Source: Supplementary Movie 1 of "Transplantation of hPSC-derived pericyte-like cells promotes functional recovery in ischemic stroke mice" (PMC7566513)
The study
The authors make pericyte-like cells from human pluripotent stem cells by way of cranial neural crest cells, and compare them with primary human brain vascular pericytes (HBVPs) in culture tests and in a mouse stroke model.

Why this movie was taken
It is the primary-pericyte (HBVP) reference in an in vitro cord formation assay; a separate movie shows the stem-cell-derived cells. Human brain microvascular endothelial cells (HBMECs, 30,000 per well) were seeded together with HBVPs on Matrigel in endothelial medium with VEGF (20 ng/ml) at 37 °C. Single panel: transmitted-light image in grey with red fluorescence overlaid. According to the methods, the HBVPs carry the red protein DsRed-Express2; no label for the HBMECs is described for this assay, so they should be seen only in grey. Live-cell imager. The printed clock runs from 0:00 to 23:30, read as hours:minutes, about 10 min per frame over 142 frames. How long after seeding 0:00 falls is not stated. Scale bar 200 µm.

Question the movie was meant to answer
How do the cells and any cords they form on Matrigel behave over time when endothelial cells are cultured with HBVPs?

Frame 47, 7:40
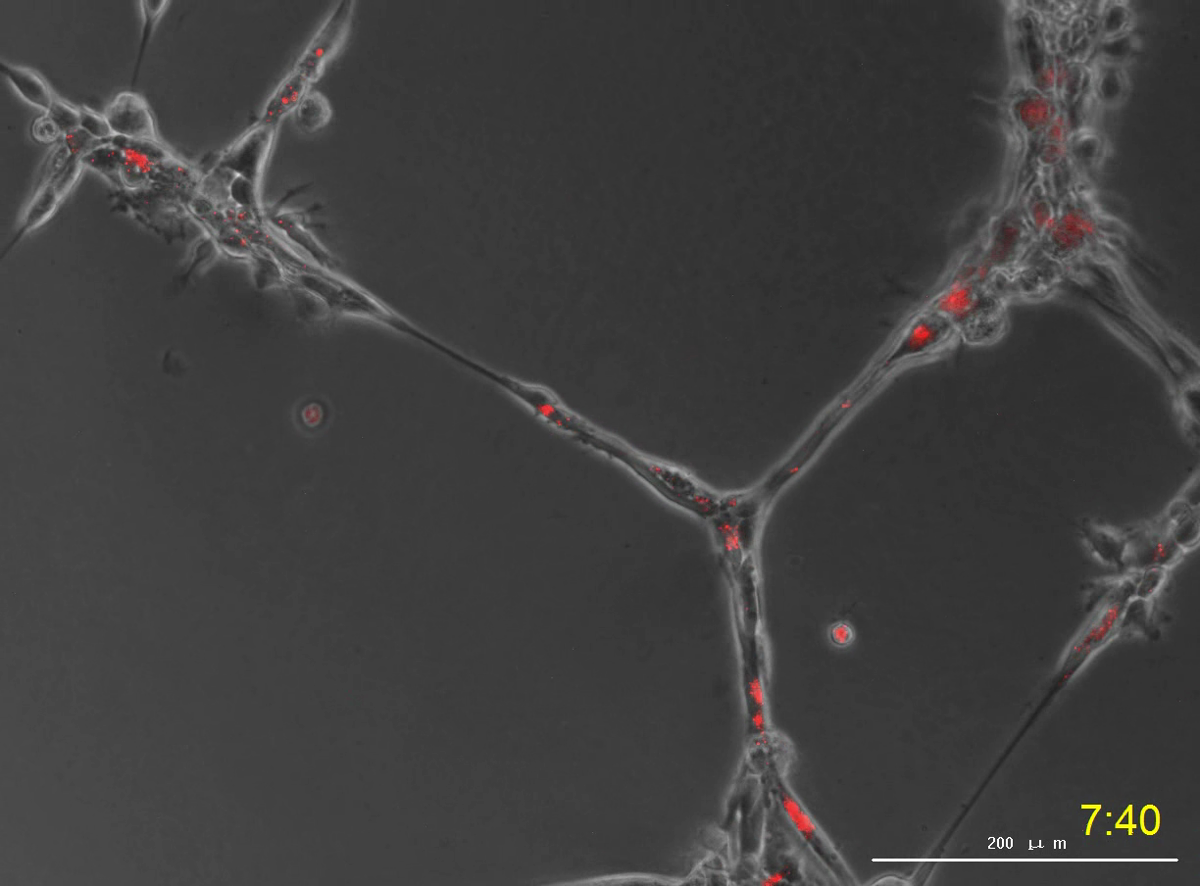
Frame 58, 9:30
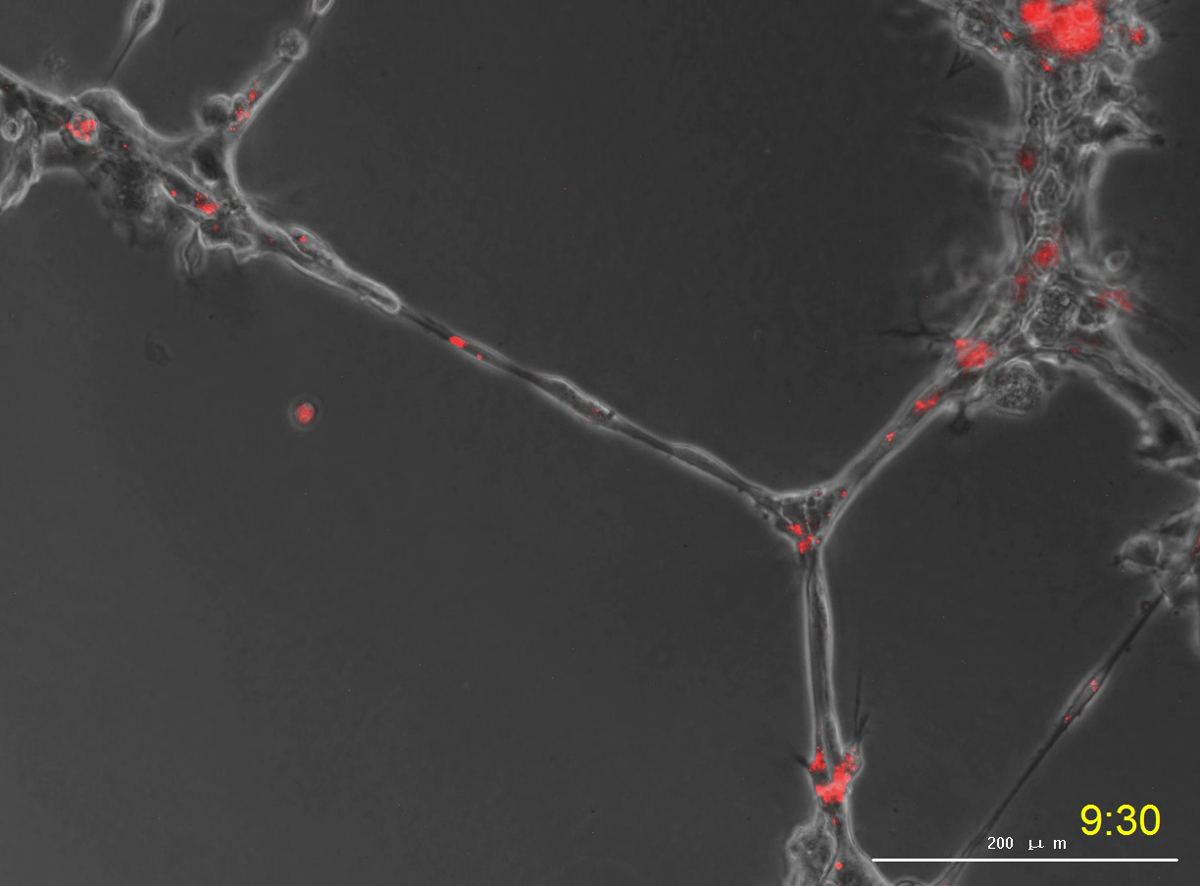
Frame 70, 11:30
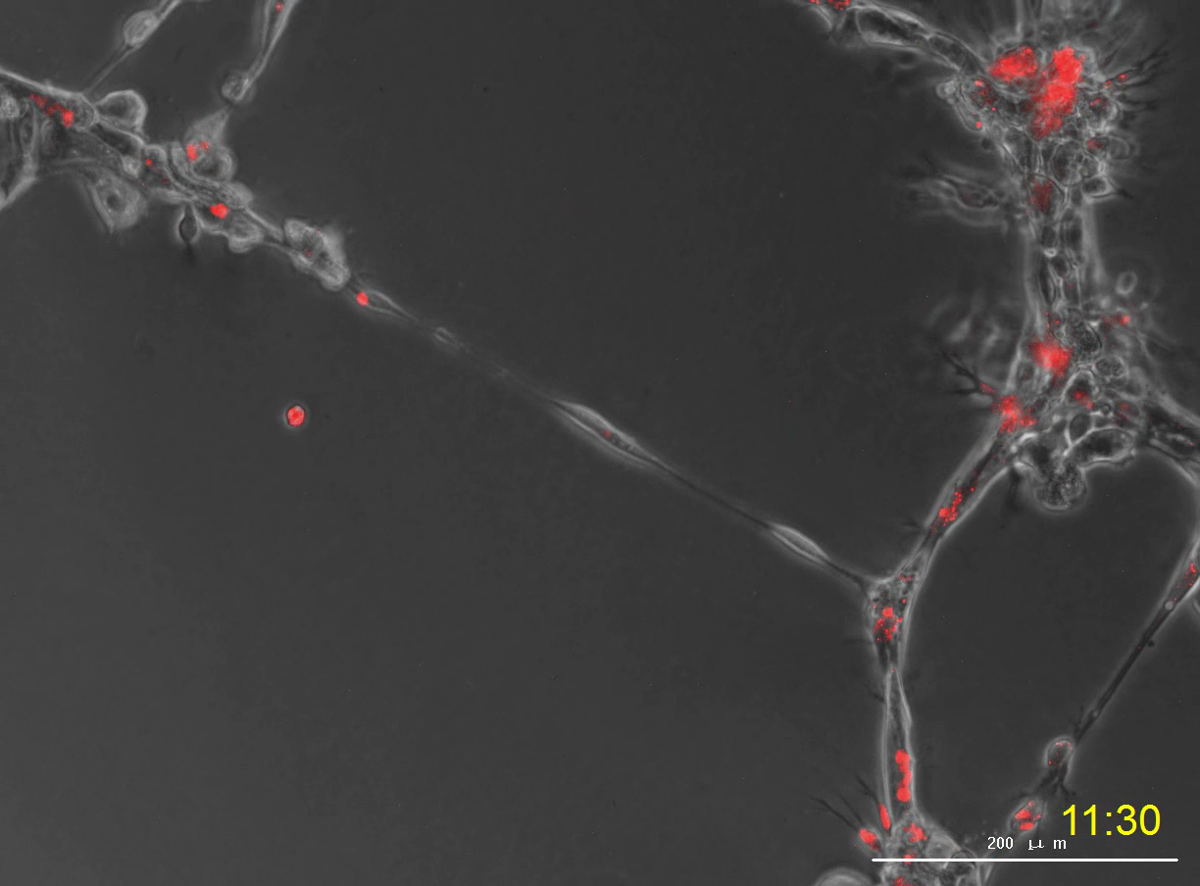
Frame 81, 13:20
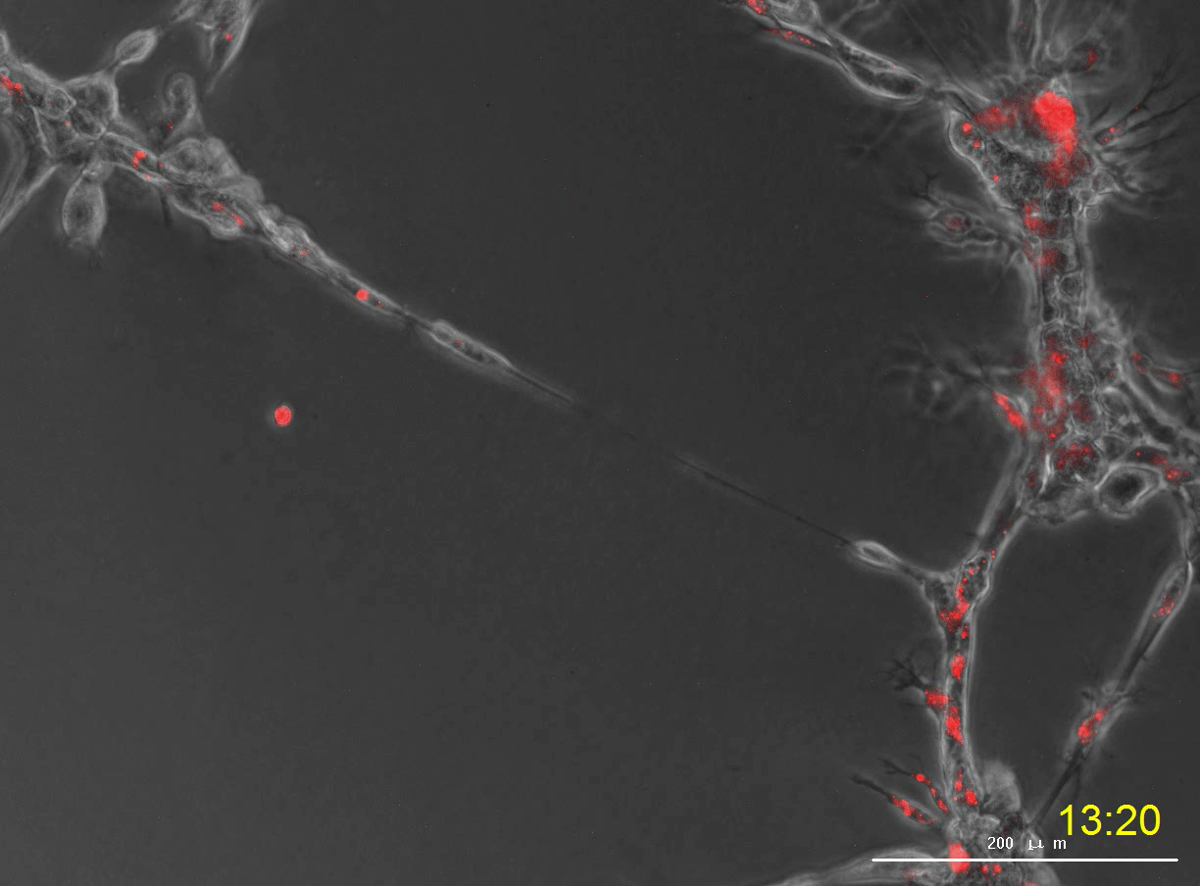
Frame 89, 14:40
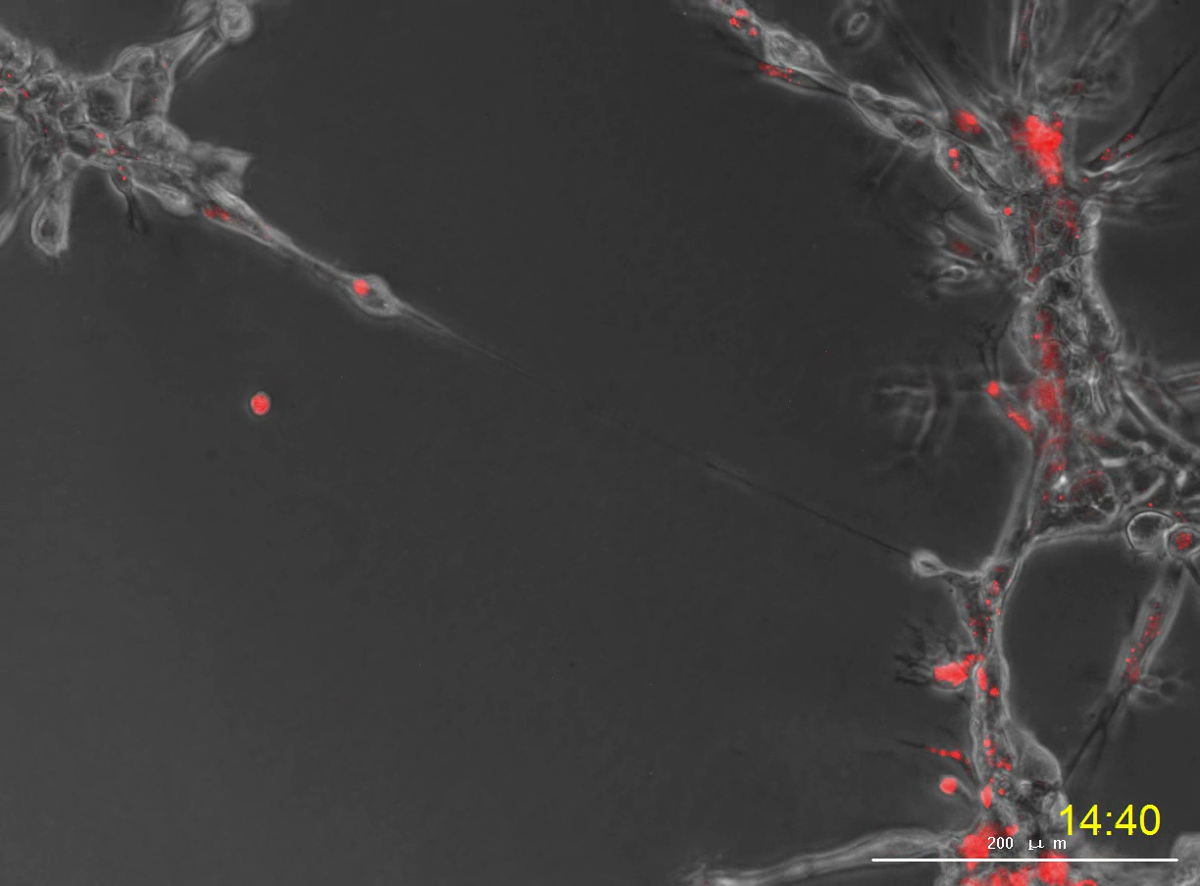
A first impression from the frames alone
A second phase: smooth contracting cords turn into spiky asters that send out radial processes. In the first hours the cells mainly make smooth, taut cords. From about 7:20 the right node's margin becomes hairy, by 13:20-14:40 it is a star of long radial processes, and from about 18:00 the left node also carries tapered fingers pointing into the gap. So contraction is not the only late programme. Inference: aggregates formed by collapse begin to sprout into or grip the gel, as spheroids do in 3D sprouting assays. The left node's fingers carry little DsRed, so pericytes may not be required at every tip. The notes treat the late phase mostly as collapse.

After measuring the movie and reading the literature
Shrinking cell clumps also send out sprouts
While a network of brain vessel cells and pericytes pulls itself into clumps, the clumps also grow branched, cell-bearing processes; at least one moves clearly outward, while others lengthen partly because the clump retreats from them.

The tests that would settle this are missing: no z-stacks, no endothelial marker, no wells without pericytes, and I did not track every front. What follows is limited to one field of primary pericytes and one of stem-cell-derived cells.

When endothelial cells are spread on Matrigel with pericytes they make cords. The paper follows how long those cords last; primary pericytes pull the network into a ball, plotted as lost cord length. The first reader noticed that the clumps also become spiky. This is real in 2 of 2 nodes. In the right node, branched processes appear between 7:20 and 8:40, and one grows where a labelled pericyte sits. By 13-15 h the node is a star of cell columns with antler-like tips. Process length rises about tenfold from its minimum, though only twofold from the first frame, when cells were still spreading.

Are the spikes growing, or left behind by a retreating clump? Both. The one tip cell I tracked moved 91 µm outward in 7 h. But before that it had been carried inward, and of about four labelled fronts in the kymographs it is the only one that clearly moved outward; the others stood still or moved inward. Specks near the node shifted inward (7 of 7, one doubtful), which may mean the gel is being hauled in, so that even a stationary front advances through it. The specks matched poorly, so this is inference. At the left node, new forked fingers appear and lengthen by eye, while the longest tapered finger is only the recoiling stub of a snapped cord.

The reader's remark that left fingers carry little DsRed does not hold for the main one: it is red when in focus, and its red follows sharpness (r=0.90). 'Second phase' also overstates it, because sprouting and contraction overlap.

The stem-cell-derived movie repeats the morphology earlier and more densely (1 of 1). Different display contrast prevents a numerical comparison, and without endothelial-only wells nobody can say whether mural cells cause it.

The paper neither describes nor measures the sprouts in the parts I read. The kind of event is known: adipose vascular cells on Matrigel cluster and then send out branched tip cells, and pericytes invade gels. What remains is a brain-cell version that overlaps with contraction, with a labelled mural cell sometimes in front, whereas a fibrin study found endothelial cells ahead. Next: track all fronts against gel-embedded beads, with an endothelial label, endothelial-only wells and MMP inhibition.

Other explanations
1. Retraction fibres or cells left behind by a retreating node: about 0.35 as the main cause of right-node lengthening. For: stationary and inward-moving fronts; it is what is seen for the broken-cord stub at the left node. Against as a full account: the one tracked outward tip and new forked fingers at the left node. If the gel really moves inward as the specks suggest, a stationary front would be advancing through it, but that is inference on weak tracks.
2. Focus change revealing existing processes: 0.05 as a full account. It affects red and fine detail but not the 91 µm displacement.
3. Stage drift: below 0.03; tip and nearby specks move oppositely.
4. Mainly single pericytes migrating out: 0.2, may overlap with the best explanation. For: red cells at several fronts and one detached. Against: unlabelled multicellular stalks.
5. First reader's 'pericytes not required at every tip': not decidable. The main left finger is red when in focus; some other fronts look unlabelled but may be out of focus or dim.

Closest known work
Nearest: PMC5760587 (opened). Adipose stromal vascular fraction on Matrigel forms clusters by 18 h, then tip cells with dendritic-like extensions leave clusters by about 36 h, then stalks and branching. Same: mixed vascular population on Matrigel, clusters, then branched sprouts. What is left as new: brain cells, sprouts from a contracting cord network, timing overlapping with contraction, and a labelled mural cell at some fronts.
PMC9600603 (opened): HUVECs alone on Matrigel form clusters and unstable tubes; tip-like cells only in MSC co-culture.
PMC4512698 (opened): in fibrin, endothelial sprouts migrate ahead of pericytes; opposite order to the red fronts here.
PMC6770602 (opened): in aortic rings pericytes move independently of endothelial cells.
PMC11219904 (opened): pericytes invade 3D collagen in response to endothelial factors.
PMC5520106, PMC5725907, PMC3898355: found, not opened.

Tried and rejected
Stage drift rejected. Frame repeats not found. Retraction rejected as a full account, kept as a substantial contributor at the right node and as the account of the left cord stub. DsRed-poor left fingers rejected as evidence, since red there follows focus. Mid-field zero not relied on as a control. Quantitative comparison of the two movies rejected: Movie 2 has about twice the contrast and was rescaled. Automatic tracking of the floating red cell fails after frame 110. Searches for late sprouting after collapse of a flat Matrigel network gave no closer match than PMC5760587.

